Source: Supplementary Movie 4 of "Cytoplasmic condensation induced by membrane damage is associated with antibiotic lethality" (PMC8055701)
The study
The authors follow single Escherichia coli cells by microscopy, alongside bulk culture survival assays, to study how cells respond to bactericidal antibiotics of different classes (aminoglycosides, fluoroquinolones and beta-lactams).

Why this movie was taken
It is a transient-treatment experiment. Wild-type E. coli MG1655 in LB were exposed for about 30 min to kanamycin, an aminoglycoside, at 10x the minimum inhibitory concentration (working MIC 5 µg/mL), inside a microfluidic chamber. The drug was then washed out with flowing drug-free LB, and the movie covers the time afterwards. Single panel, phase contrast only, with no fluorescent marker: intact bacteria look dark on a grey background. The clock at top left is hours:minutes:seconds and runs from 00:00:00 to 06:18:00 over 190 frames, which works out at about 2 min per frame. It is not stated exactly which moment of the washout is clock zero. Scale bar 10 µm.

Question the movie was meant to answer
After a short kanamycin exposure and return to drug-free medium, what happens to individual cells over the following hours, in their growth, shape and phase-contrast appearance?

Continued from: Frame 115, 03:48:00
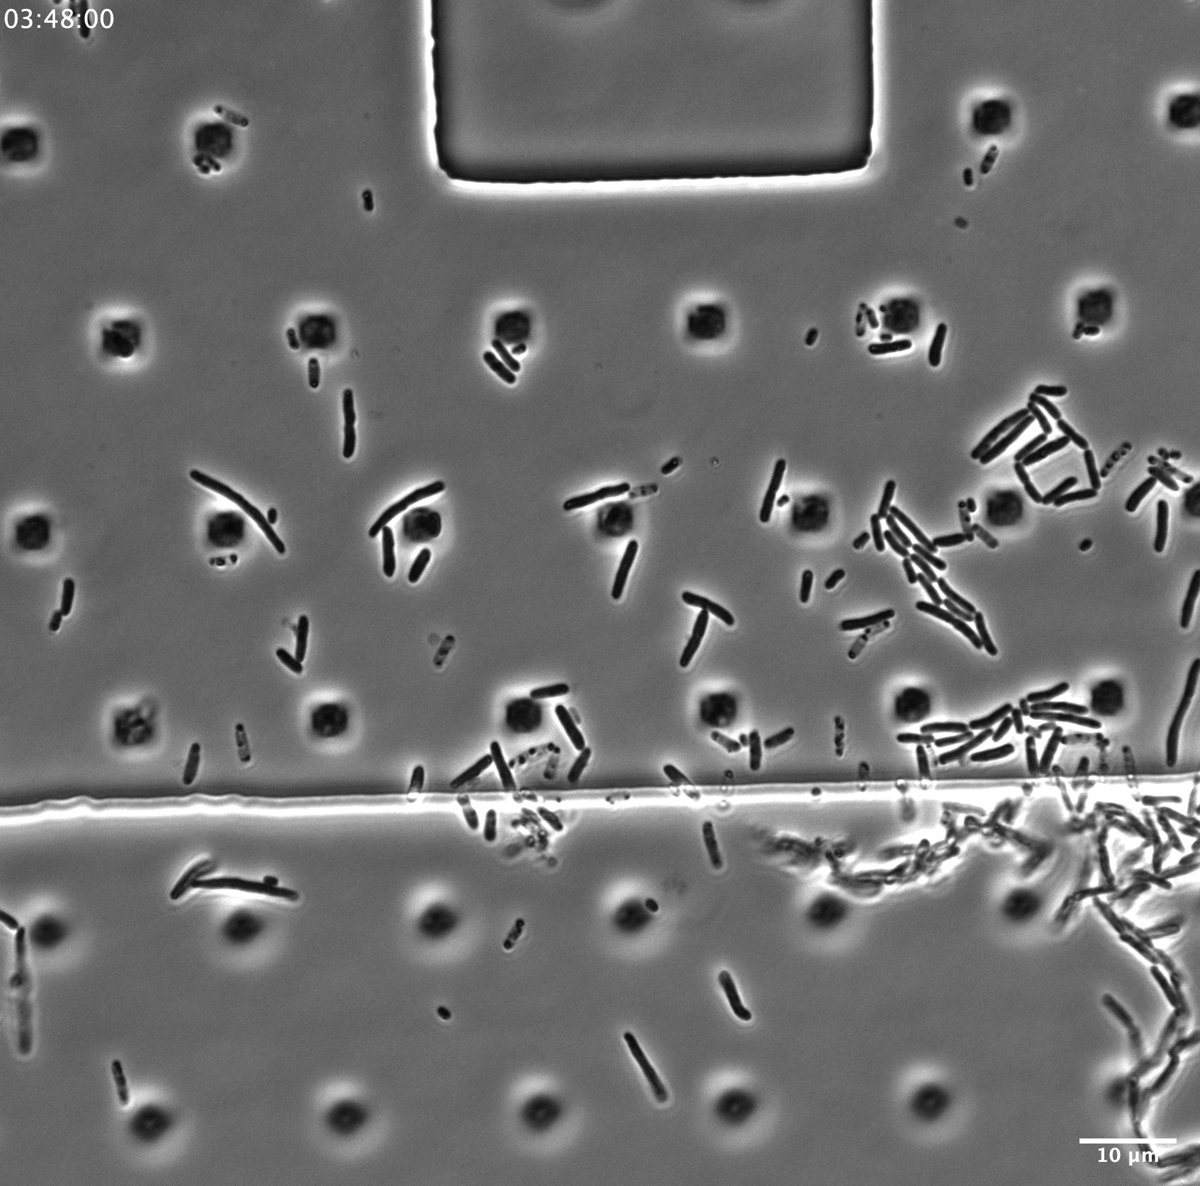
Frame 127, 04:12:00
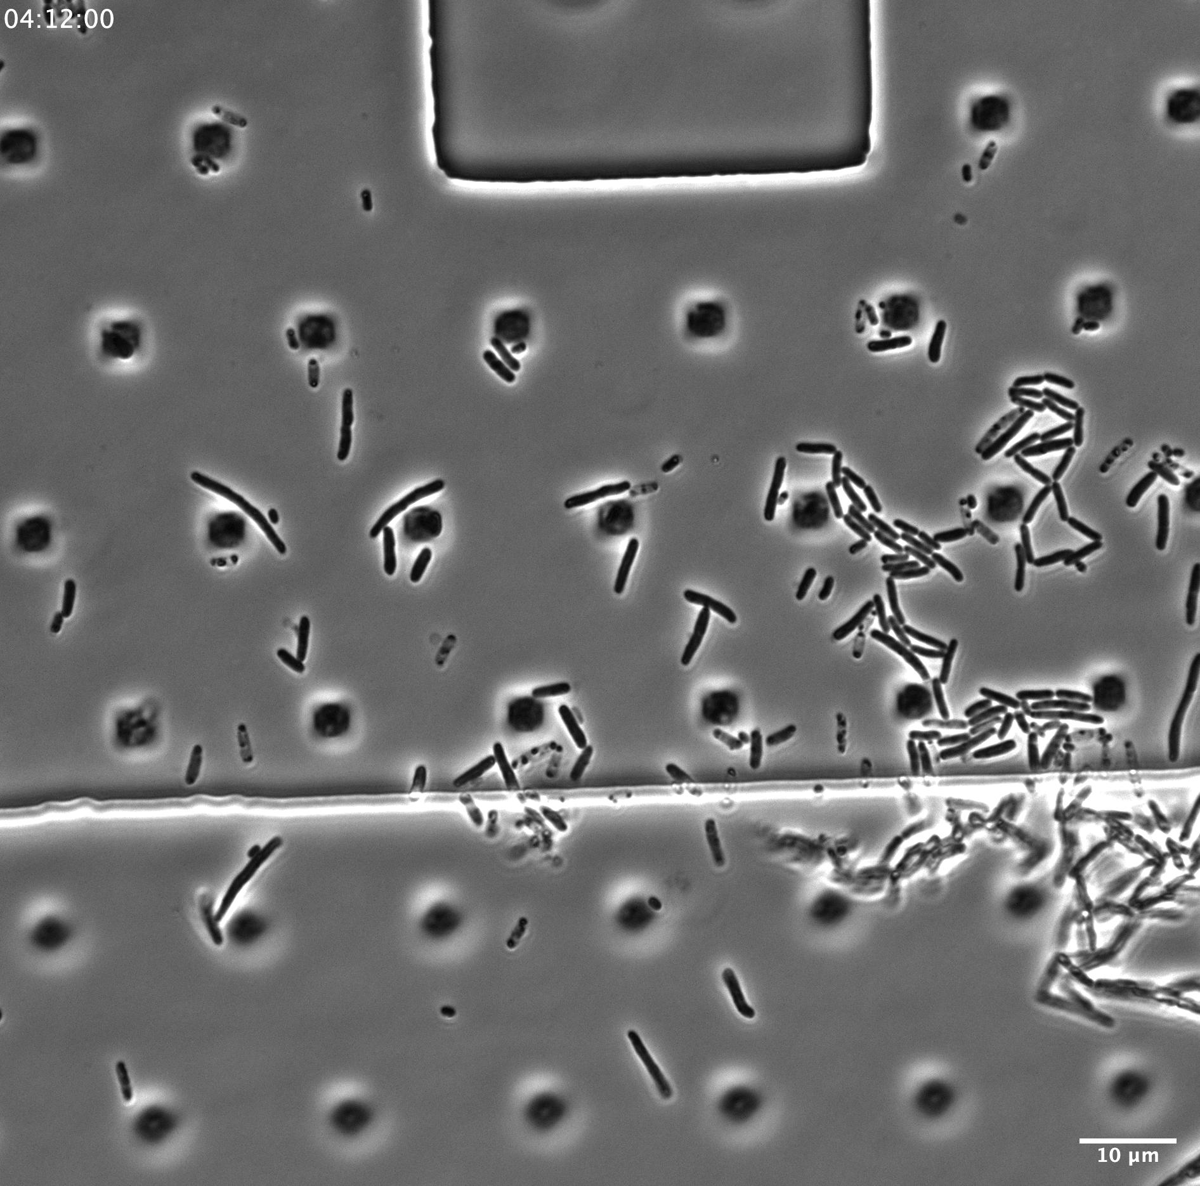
The recovered lineages are multiplying, with their dark area in the right-hand clusters rising by about 60% in 24 minutes, close to an ordinary LB growth rate. Rods in the central right cluster lengthen, constrict and separate while sisters stay touching, so the group reaches the post below and catches one dark rod beside a mottled one. The ring at the upper-right post buckles into a folded chain as its linked rods lengthen. Capture still adds some cells.

Restored growth does not guarantee survival. In the cluster above the step, one rod elongates from about 3.5 to 5.7 µm between 03:36 and 03:54, while its end-to-end neighbour does the same and then divides; but the first rod turns grey from about 04:04, still at its full length. So its membrane probably failed after wall growth had resumed, as if damage or retained drug persisted alongside renewed synthesis.

Fresh medium alone does not rescue the others: the long curved rod at its post and the isolated dark rods below the step keep their length. One of the paired rods beside the expanding upper-right chain turns patchy and paler, so late membrane failure continues even in contact with proliferating cells. This favours damage within each cell over a shared local cause.

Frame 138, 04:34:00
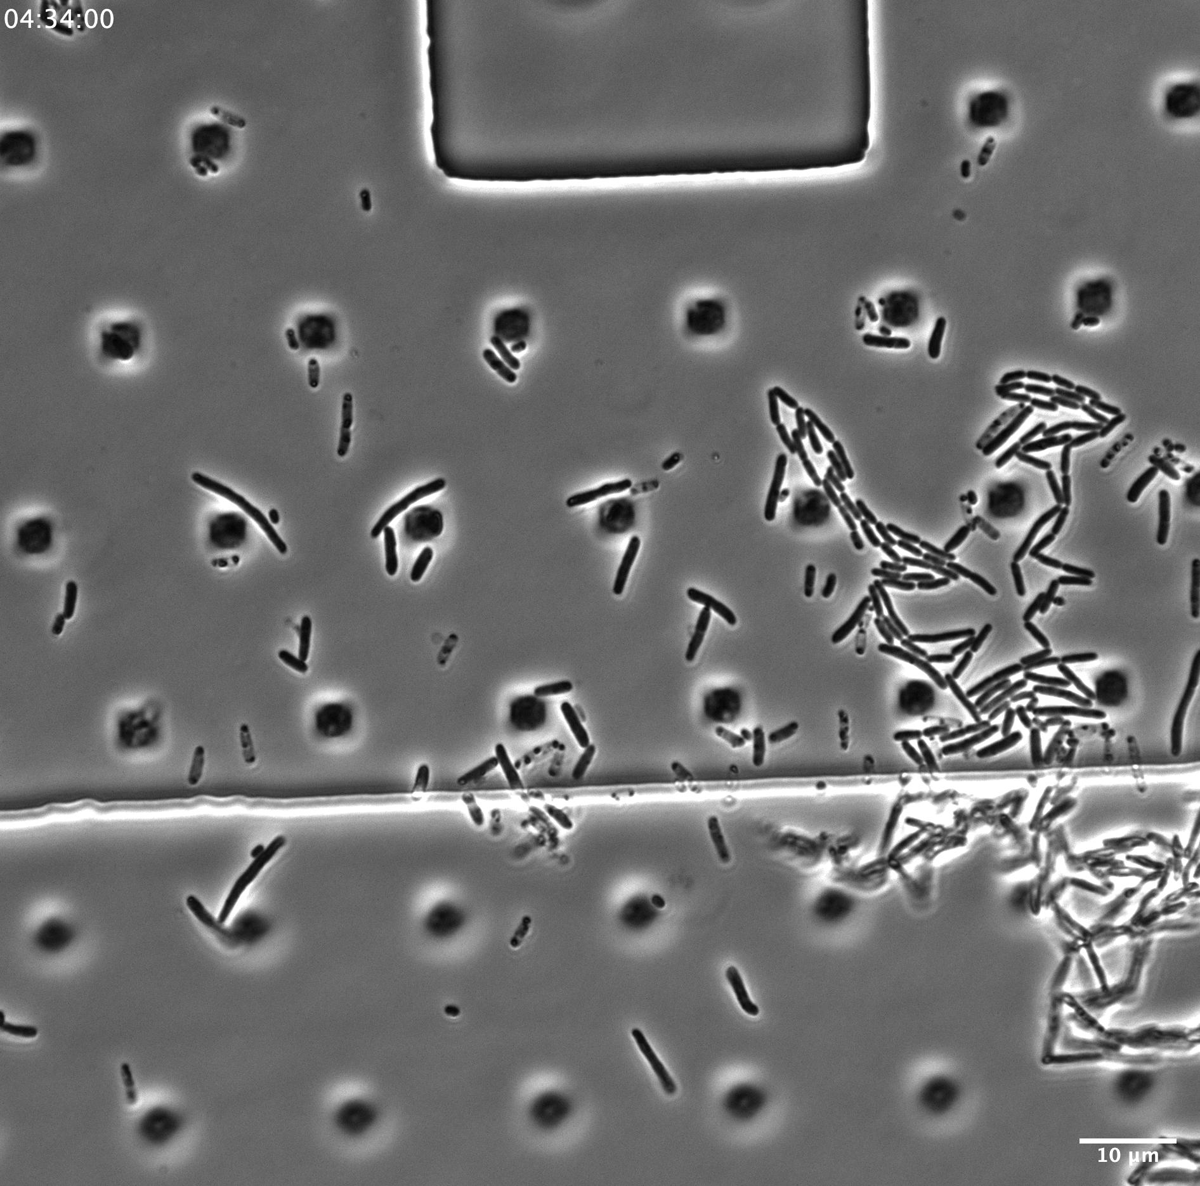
The regrowing cells keep converting fresh LB into new wall and new cells, while the arrested population makes no comparable recovery. The central right cluster gradually extends into a folded double row above its post, packed with more end-to-end rods. In the upper-right chain, the top rods become more numerous and line up side by side, while its lower arm lengthens and swings down until it meets the cluster above the step at 04:34. This fits elongation and division with sisters still touching, so that growth pushes linked cells apart and the chains buckle; flow probably helps swing the free arm. The tangle below the step also spreads. Merging clusters prevent a reliable doubling time.

Membrane failure still claims arrested cells: the isolated upright rod above the left-hand curved rods turns patchy and slightly shorter, more than four hours in. Its curved neighbours, and the dark rod beside the expanding central cluster, keep their length, so darkness alone still does not predict recovery.

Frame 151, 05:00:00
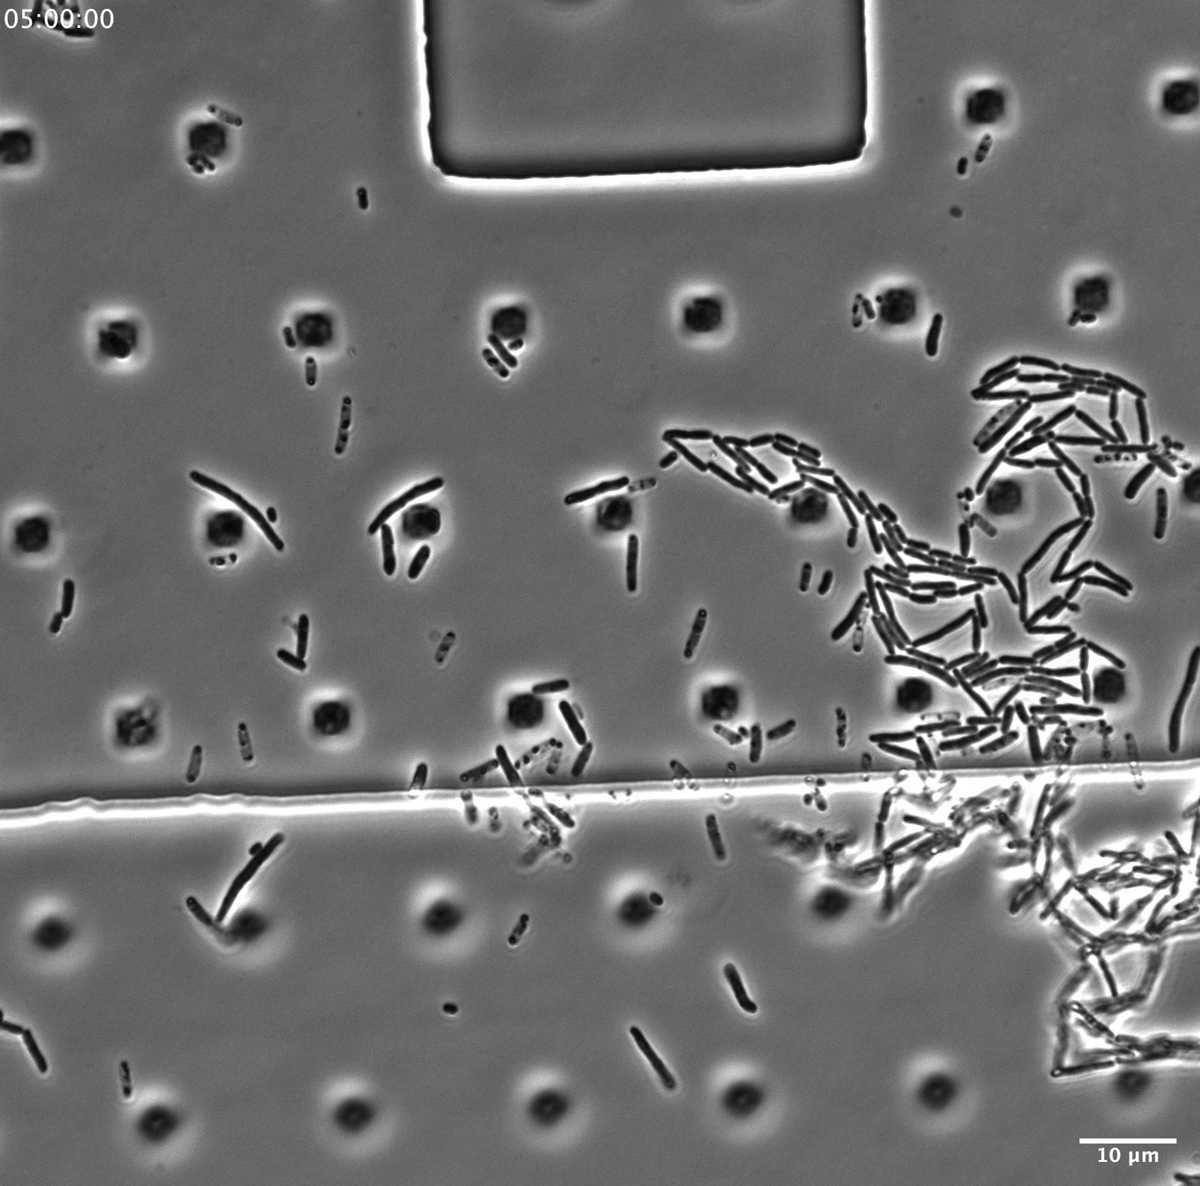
Growth of the recovered lineages is now running down, part by part. The cluster above the step stops gaining area at about 04:40, while the upper-right chain is still lengthening at 05:00. The central cluster's free double row swings toward the next post and reaches farther past its own, and its other end joins the upper-right chain, whose top arch opens toward the right-hand cluster and turns aside an already mottled rod. Insertion of new wall in still-touching sisters would produce this buckling, though flow probably contributes to the swing. The early stop could reflect local crowding or nutrient supply, or damage returning; the frames cannot separate these.

Within the stalled cluster a curved rod loses its density between 04:44 and 04:52, and a rod nearest the step turns spotted by 05:00, so membrane failure is reaching cells packed among the dividers. It also continues outside. In the T-shaped pair, the lower rod becomes patchy by about 04:48; its dark partner disappears by 04:52 with no lysis seen, so it was probably swept off. A rod below the third post in the row beneath the block also turns spotted. The dark rod beside the central cluster vanishes by 04:38, probably detached, leaving its fate unknown. The long curved rod and isolated rods below the step still keep their length five hours in.

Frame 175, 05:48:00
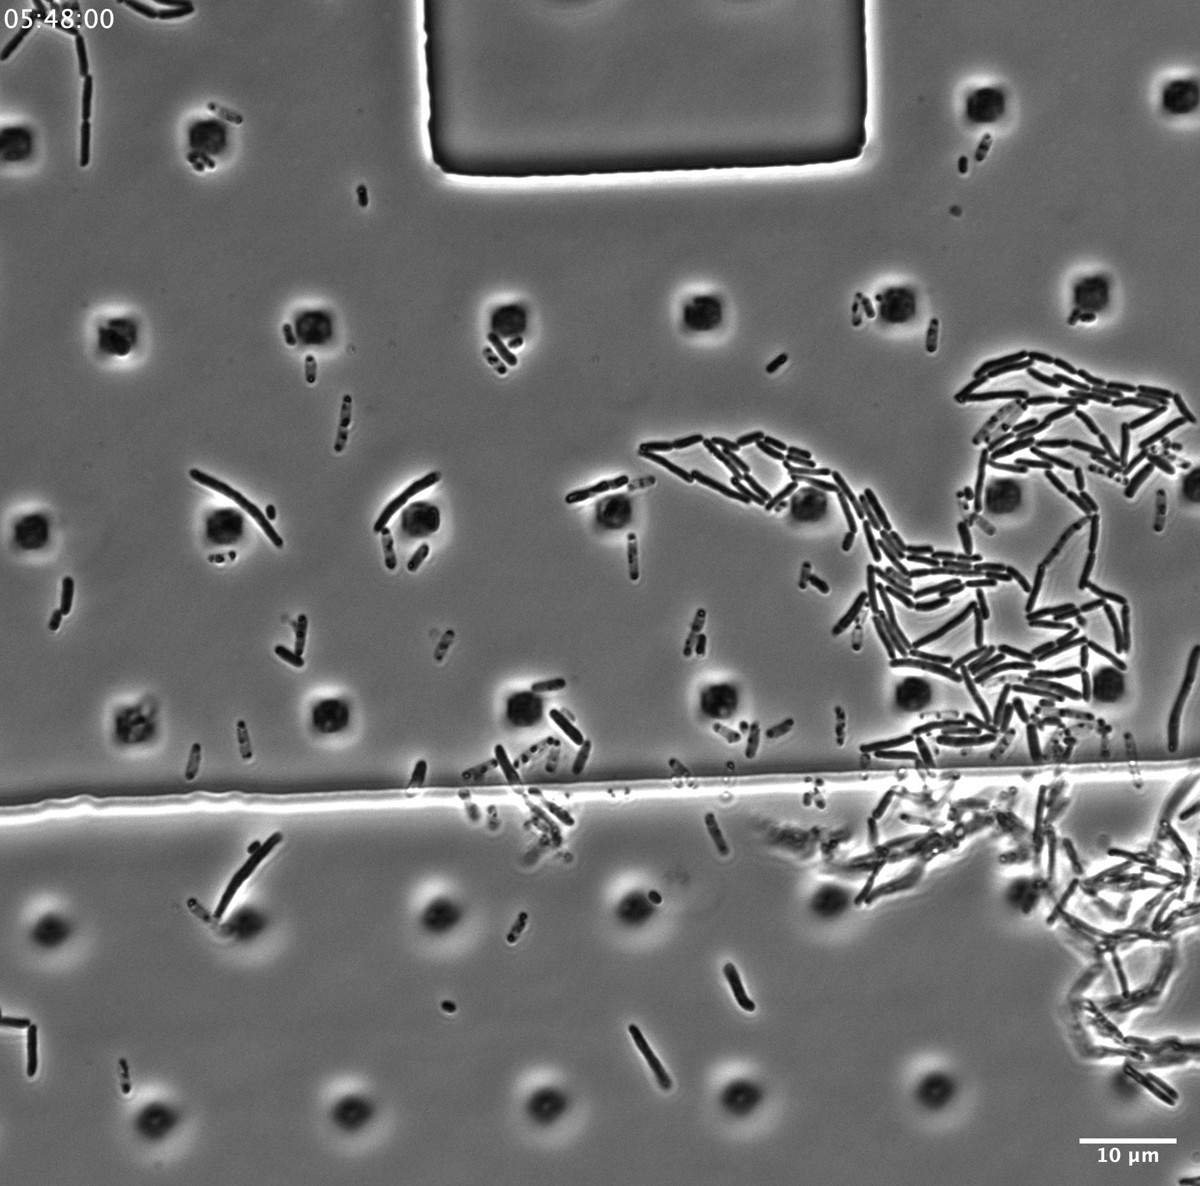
Growth in the right-hand clusters has now stopped, after several rounds of elongation and division, and membrane failure has begun inside the chain that had been growing. The central cluster and its free row gain no area for 48 minutes, more than a normal doubling time, and most rods keep their positions and lengths; the upper-right chain gains only a few per cent more, by about 05:20. A long rod linked into that chain, still growing two hours ago, turns patchy from about 05:44. Recovery here was real but not secure; residual damage, retained drug or poor local nutrition could each halt it.

A linked chain entering at the upper left behaves differently. Its bent end rod pinches into two at about 05:30, and those two rods lengthen together from about 7.7 to 9.5 µm between 05:36 and 05:48. This lineage is actively growing and dividing, so the stall is not chamber-wide.

Among the arrested cells, at least five previously dark rods become pale and spotted: both shorter rods under the curved rod's post, the rod hanging below the next post, the upright member of the V-shaped pair, and the short partner of the long rod below the step. A rod near the upper right post, already blotchy, also pales. Their curved or long neighbours stay dark and the same length.

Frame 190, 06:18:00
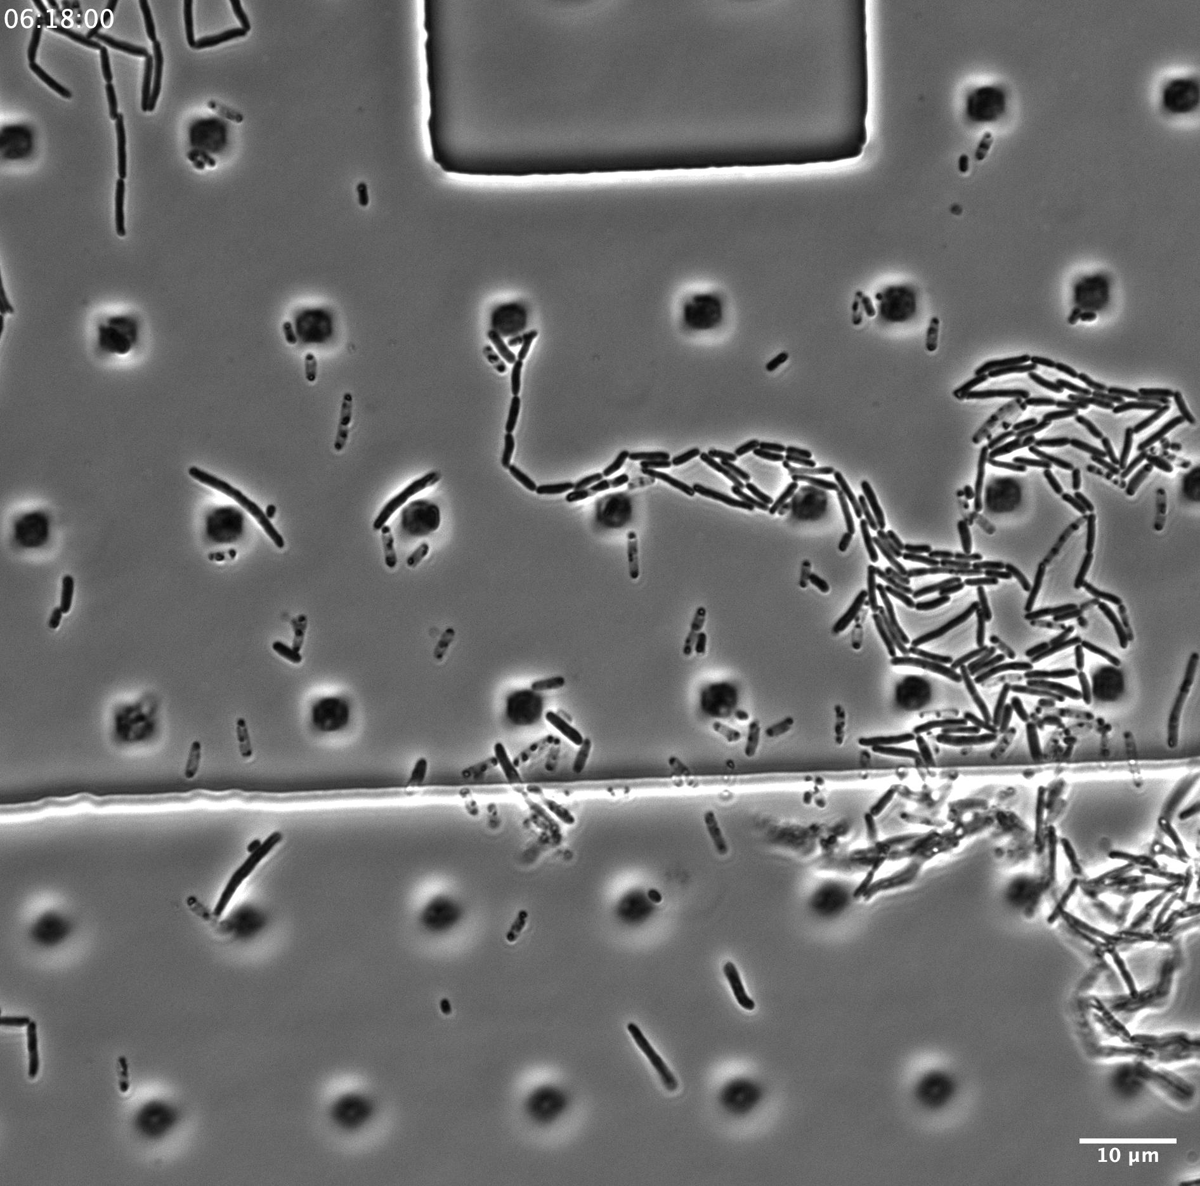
The chamber ends with three states together: a lineage still growing, stalled lineages whose members are beginning to fail, and original cells that are arrested or already empty of dense cytoplasm. The branched chain at the upper left keeps growing. Its two end rods lengthen together from about 9.5 to 12.4 µm in 30 minutes, rods farther up the arm elongate and split, and the free tip advances roughly 7 µm. It entered from outside the field, so its drug history is unknown, and its elongation appears to be slowing.

The strand now joining the large cluster to the post below the block arrives suddenly between 06:06 and 06:10, just after a similar chain appears beside the block, so it was probably carried in and snagged. Within the older clusters most rods keep their length, and several in the chain and beside it are now patchy or spotted. Renewed growth therefore did not protect every descendant from later membrane failure.

The long rod at the right edge also turns greyer and patchy, and the horizontal rod where the strand attaches is more strongly spotted, so membranes are probably still failing after six hours. The curved and long arrested rods on the left remain dark without growing: still unresolved, not demonstrably alive.

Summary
Kanamycin is known to bind the 30S ribosomal subunit, cause mistranslation and block protein synthesis, and misfolded membrane proteins can then damage the envelope. Here, washing it out did not restart most original cells. Tracked rods had the same median length at 00:48 and 02:24 as at the start. From about 01:00, one rod after another became patchy, then pale and spotted, often shorter, while keeping its rod outline; some first extruded a faint round bleb. This fits membrane failure and leakage of cytoplasm inside a wall with local gaps, and it was still spreading at 06:18. A minority recovered. One original rod grew from 3.3 to 5.9 µm by 02:48 and probably divided. Groups carried in at 03:06 elongated and divided on the right at roughly 30–35 minutes per doubling, stalled between about 04:40 and 05:20, and some of their members later turned spotted. Another lineage was still growing at the upper left at 06:18.

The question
The movie largely answers this. For the original cells, the common outcome is lasting growth arrest with unchanged rod shape, followed in many by delayed, staggered loss of phase density; none that I could track regained darkness once lost. Comparing 00:00, 02:24, 05:00 and 06:18 shows this best. Recovery also occurs, after a lag: the short rod right of the curved rod between 01:36 and 02:48 shows it in an exposed cell, and 03:06 to 03:48 shows repeated division in arrivals whose drug history is unknown. Regrowth can end again in stall or membrane failure. Flow brings and removes cells, and there is no untreated control or viability test in this field, so the movie cannot give the surviving fraction or say whether dark arrested cells are alive. The companion movie of kanamycin-treated cells reaches the same pale, spotted state.

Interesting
First, renewed growth did not always last. One rod above the step grew from 3.5 to 5.7 µm, then turned pale from about 04:04, and a chain rod failed after the clusters stalled. Growth and failure are clear; the cause is not. Retained drug, old membrane damage or poor local supply are all possible, and labelled aminoglycoside with voltage and membrane-permeability dyes could separate them.

Second, touching cells in the same medium lose density hours apart, while one rare original cell regrows. Individual E. coli can differ in how much antibiotic they accumulate (PMC9173744), but whether that explains kanamycin fate here is a guess. Measuring drug content at washout against each cell's later fate would test it.

Third, pale cells keep discrete dark spots, and some carry a faint round bleb, in one case visible about 40 minutes before the cell body lost density. The blebs suggest a local breach precedes general leakage in at least some cells. The spots could be protein aggregates, condensed nucleoid or both; an IbpA aggregate reporter, a DNA stain and a membrane dye would distinguish these.

